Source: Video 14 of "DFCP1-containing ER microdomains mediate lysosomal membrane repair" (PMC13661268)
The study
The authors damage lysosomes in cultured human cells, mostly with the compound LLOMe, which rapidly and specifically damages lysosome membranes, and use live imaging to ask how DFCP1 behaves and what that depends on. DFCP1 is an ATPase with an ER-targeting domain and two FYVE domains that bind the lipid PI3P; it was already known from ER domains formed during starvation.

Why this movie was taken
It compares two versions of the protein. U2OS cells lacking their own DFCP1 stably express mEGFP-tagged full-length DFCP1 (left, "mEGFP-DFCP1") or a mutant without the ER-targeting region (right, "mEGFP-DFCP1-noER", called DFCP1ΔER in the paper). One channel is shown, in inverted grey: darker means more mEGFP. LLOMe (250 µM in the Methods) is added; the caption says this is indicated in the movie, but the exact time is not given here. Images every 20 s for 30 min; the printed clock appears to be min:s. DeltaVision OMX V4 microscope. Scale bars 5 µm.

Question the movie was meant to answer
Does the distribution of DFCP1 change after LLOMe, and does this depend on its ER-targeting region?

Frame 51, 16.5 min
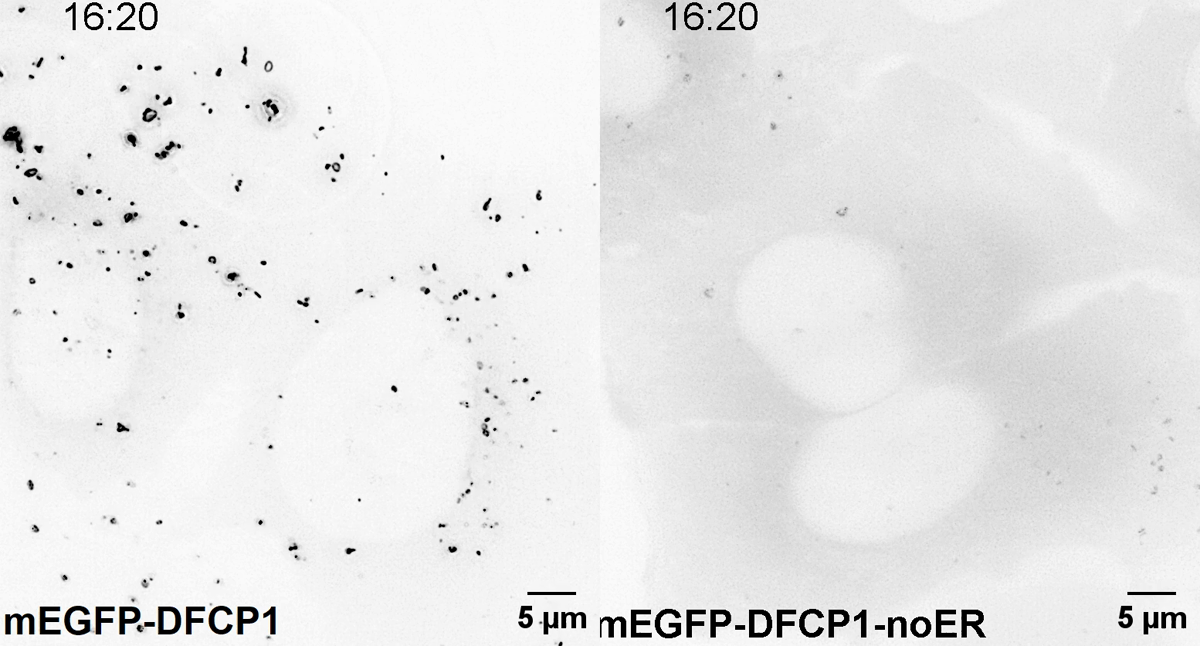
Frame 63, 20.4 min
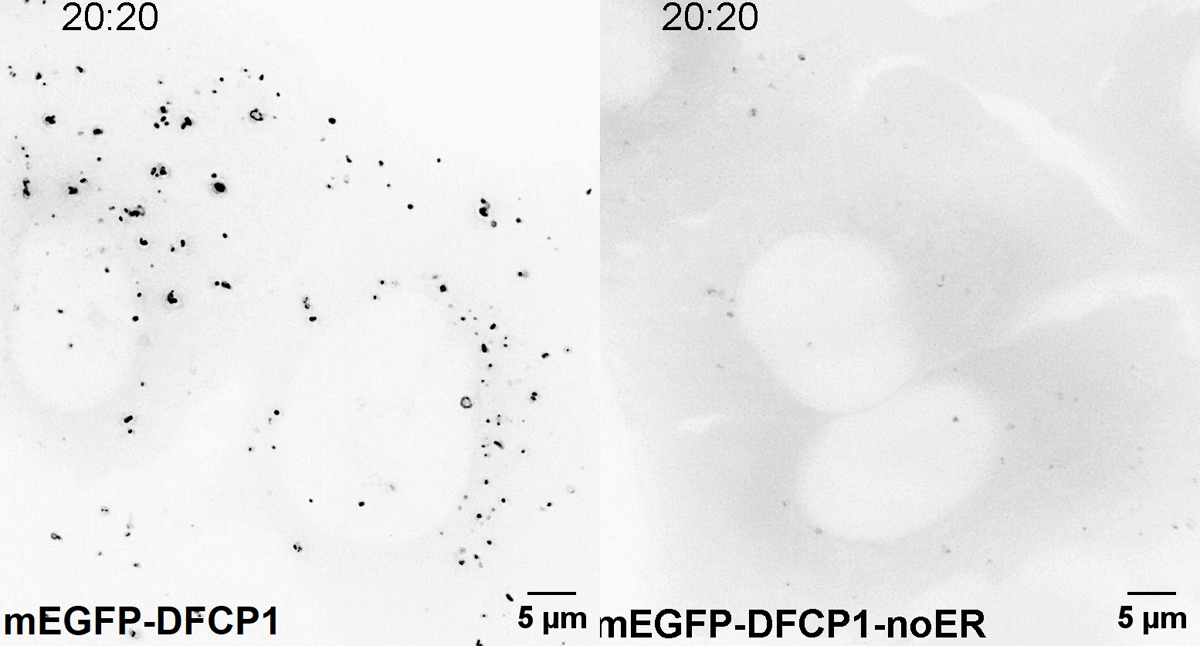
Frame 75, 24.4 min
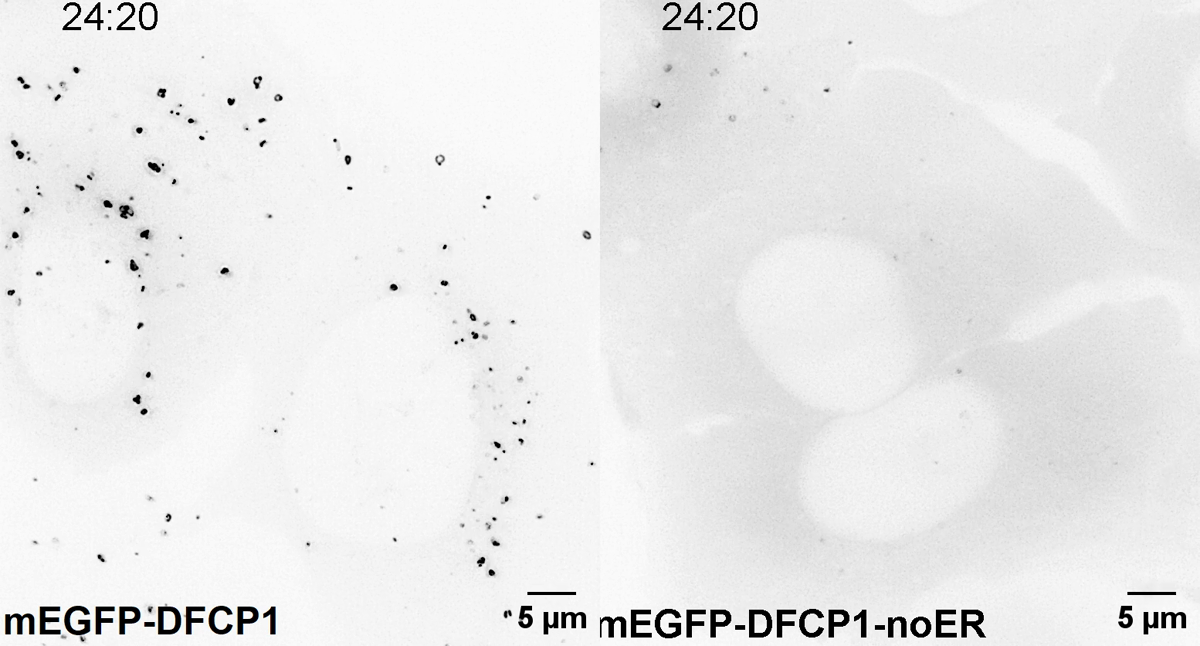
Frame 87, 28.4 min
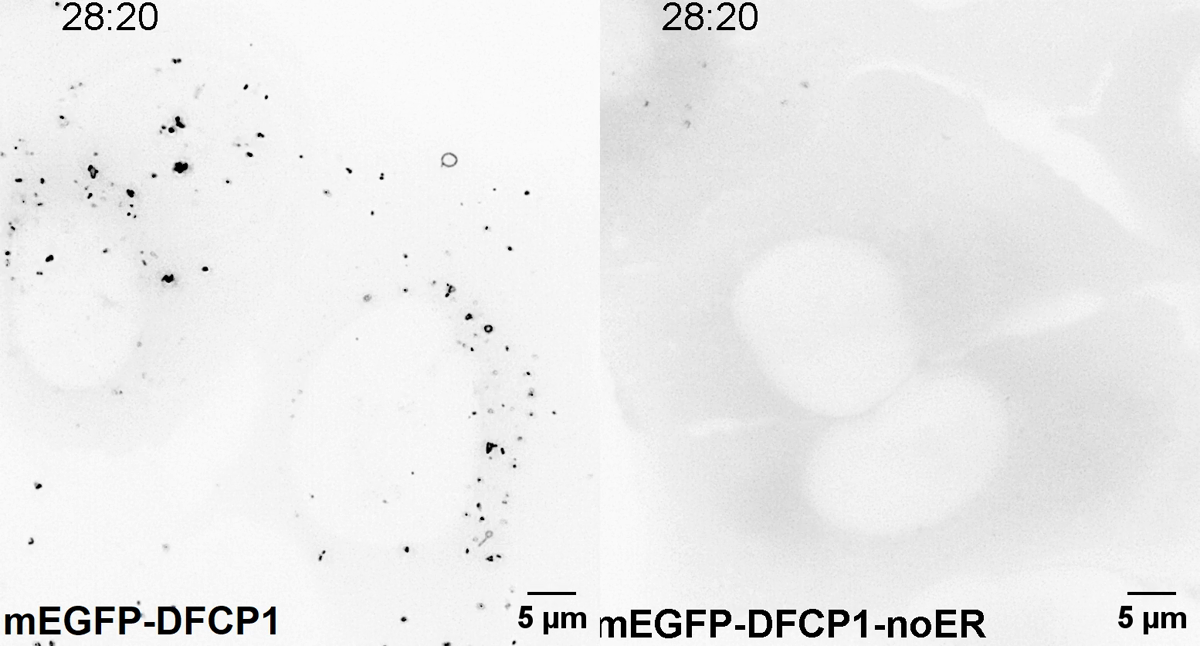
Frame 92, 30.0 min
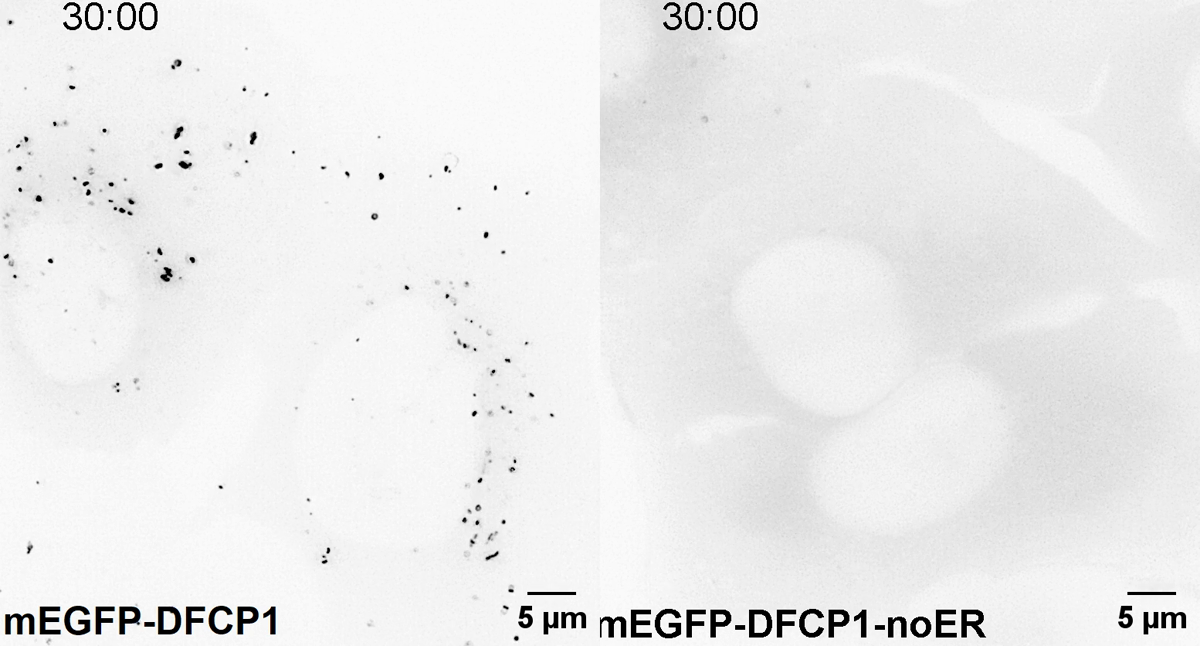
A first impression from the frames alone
A DFCP1 ring loads signal while widening, then fades at constant width as a dense focus appears on its edge. Seen, with the measurements given in the notes: the ring widens from about 0.9 to 1.4 µm while its total signal more than doubles. It then stays about 1.5 µm wide as the rim pales, and a dense focus strengthens at its edge from 28:40. Inference: recruitment and release look like separate phases. DFCP1 may leave as PI3P falls, or retract into one patch such as an ER contact or a budding site. Starvation omegasomes are reported to constrict, so fading without shrinkage suggests a different ending. The focus could also be a neighbouring organelle that docked.

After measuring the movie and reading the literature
Repair protein leaves a ring without tightening it
After lysosome damage, one ring of the repair protein DFCP1 dimmed, brightened again and then disappeared while the circle it outlined kept widening, and in another movie a marked circle likewise kept its size while DFCP1 came and went.

What could not be tested comes first. This movie has one channel and one visible plane, so what the ring surrounds, whether PI3P changes and whether signal moves into the dot remain unknown.

After lysosome damage, DFCP1 collects on ER patches that can wrap a lysosome. The first reader saw a ring widen and brighten, then pale at fixed width while a dot grew on its edge. The ring is real, but the order differs. Followed from its start as a spot, it widens from 0.70 µm at frame 74 to 1.56 µm at frame 89, and only then stays level. Signal peaks at frame 73, falls by more than half by frame 77, rises threefold to frame 84, and falls again. The first reader began at the trough. The last fade starts during widening: the rim loses about 42% of its peak brightness between frames 84 and 88. Bleaching cannot explain recovery, and leaving the middle of a fixed sphere should narrow the ring. The ring's interior does brighten with its rim, so some axial change is possible.

A second ring goes from pale at 1.07 µm to bright at 1.54 µm and dimmer at 1.86 µm, then breaks up. Its earlier bright phase is by eye, and it measures narrower, 1.58 µm, just before it vanishes. Other tracked rings are mixed; one widened and shrank back. The claim therefore covers individual rings, not rings in general. No rings were counted in five frames of the no-ER side.

The simplest reading is that width belongs to the organelle and brightness to its coat. In Video 21, one ring marked by VPS13C stays near 1.25 µm while DFCP1 arrives as a patch, spreads, breaks into arcs and vanishes. It does not widen or reload. Fading without shrinking is thus ordinary for a coat leaving a lysosome, and need not modify the constriction seen in starvation (PMC10329651). The source text describes puncta becoming rings, then diffuse. I found no mention of widening or repeated loading, but its figures were not available to view.

The dot begins as a faint tail on the rim at frame 86 and sharpens in place, with a second dot on the edge and a third two micrometres away. Most rim signal was lost before it grew. Other structures nearby also brighten modestly then. A new DFCP1 domain is more likely than transfer.

What is left as new is repeated brightening on a widening ring: one ring measured, one partly by eye. LAMP1, PI3P and leakage imaged together in 3D would test it.

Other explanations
1. An omegasome with an unusual ending (about 15%). For: similar size, same protein; some tracked rings do return to small size. Against: wild-type starvation omegasomes rapidly and completely constrict (PMC10329651), while ring A does not.
2. Rim signal flows into the focus (about 20% as a contributor). For: timing, position; in Video 21 the coat breaks into arcs before it goes. Against: most rim loss precedes focus growth; a spot also appears off the ring; clipping prevents a mass balance.
3. A neighbouring organelle docks (about 15%). For: one channel, 20 s gaps. Against: starts as a faint tail on the rim; no incoming object seen.
4. Focus drift or axial movement (about 15% for the brightness changes). For: no neighbouring planes; interior signal rises with the rim. Against: width rises through both fades, where leaving the equator of a fixed sphere would narrow it; nearby spots look sharp. Growth could hide some drift.
5. Bleaching or display scaling (under 3%). Against: threefold recovery after f77; no common dip in the field.
6. Widening by fusion rather than osmotic swelling: not excluded. No visible steps at 20 s.

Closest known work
PMC13661268 (source, opened in passages) is nearest: same cells and damage, puncta to rings or cups, then diffuse. Left as new: width against brightness in one ring, with a dip and a second peak during widening, and dots appearing at the end.
PMC10329651 (opened, passages): starvation omegasomes expand then rapidly and completely constrict; ATPase mutants stall at about 0.8 µm. Differs: ring A fades at about 1.5 µm.
PMC13328759 (opened, passages): VPS13C binds osmotically stressed and damaged lysosomes and supports ER wrapping; cites LYVAC as essential for vacuolation. No DFCP1 hits in the passages returned.
PMC6062606 (abstract opening only): repeated recruitment waves of ESCRT proteins on single endosomes; different protein and membrane.
PMC9562894 (abstract opening only): omegasome puncta grow, then shrink and disappear.

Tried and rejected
A single load-then-release cycle for ring A: rejected, f77 is a trough. Fading only after growth stops: rejected. 'All rings widen and vanish wide': rejected, tracks in a check are mixed. A weak earlier bump in ring A (6.0k at f68, 4.3k at f69) is not counted. The first fit failed at f92 and was replaced by a check. Checks gave no output and are not used; a check was uninformative. Tracking of Video 10 did not finish. Rim-to-focus transfer could not be tested because the focus is clipped.

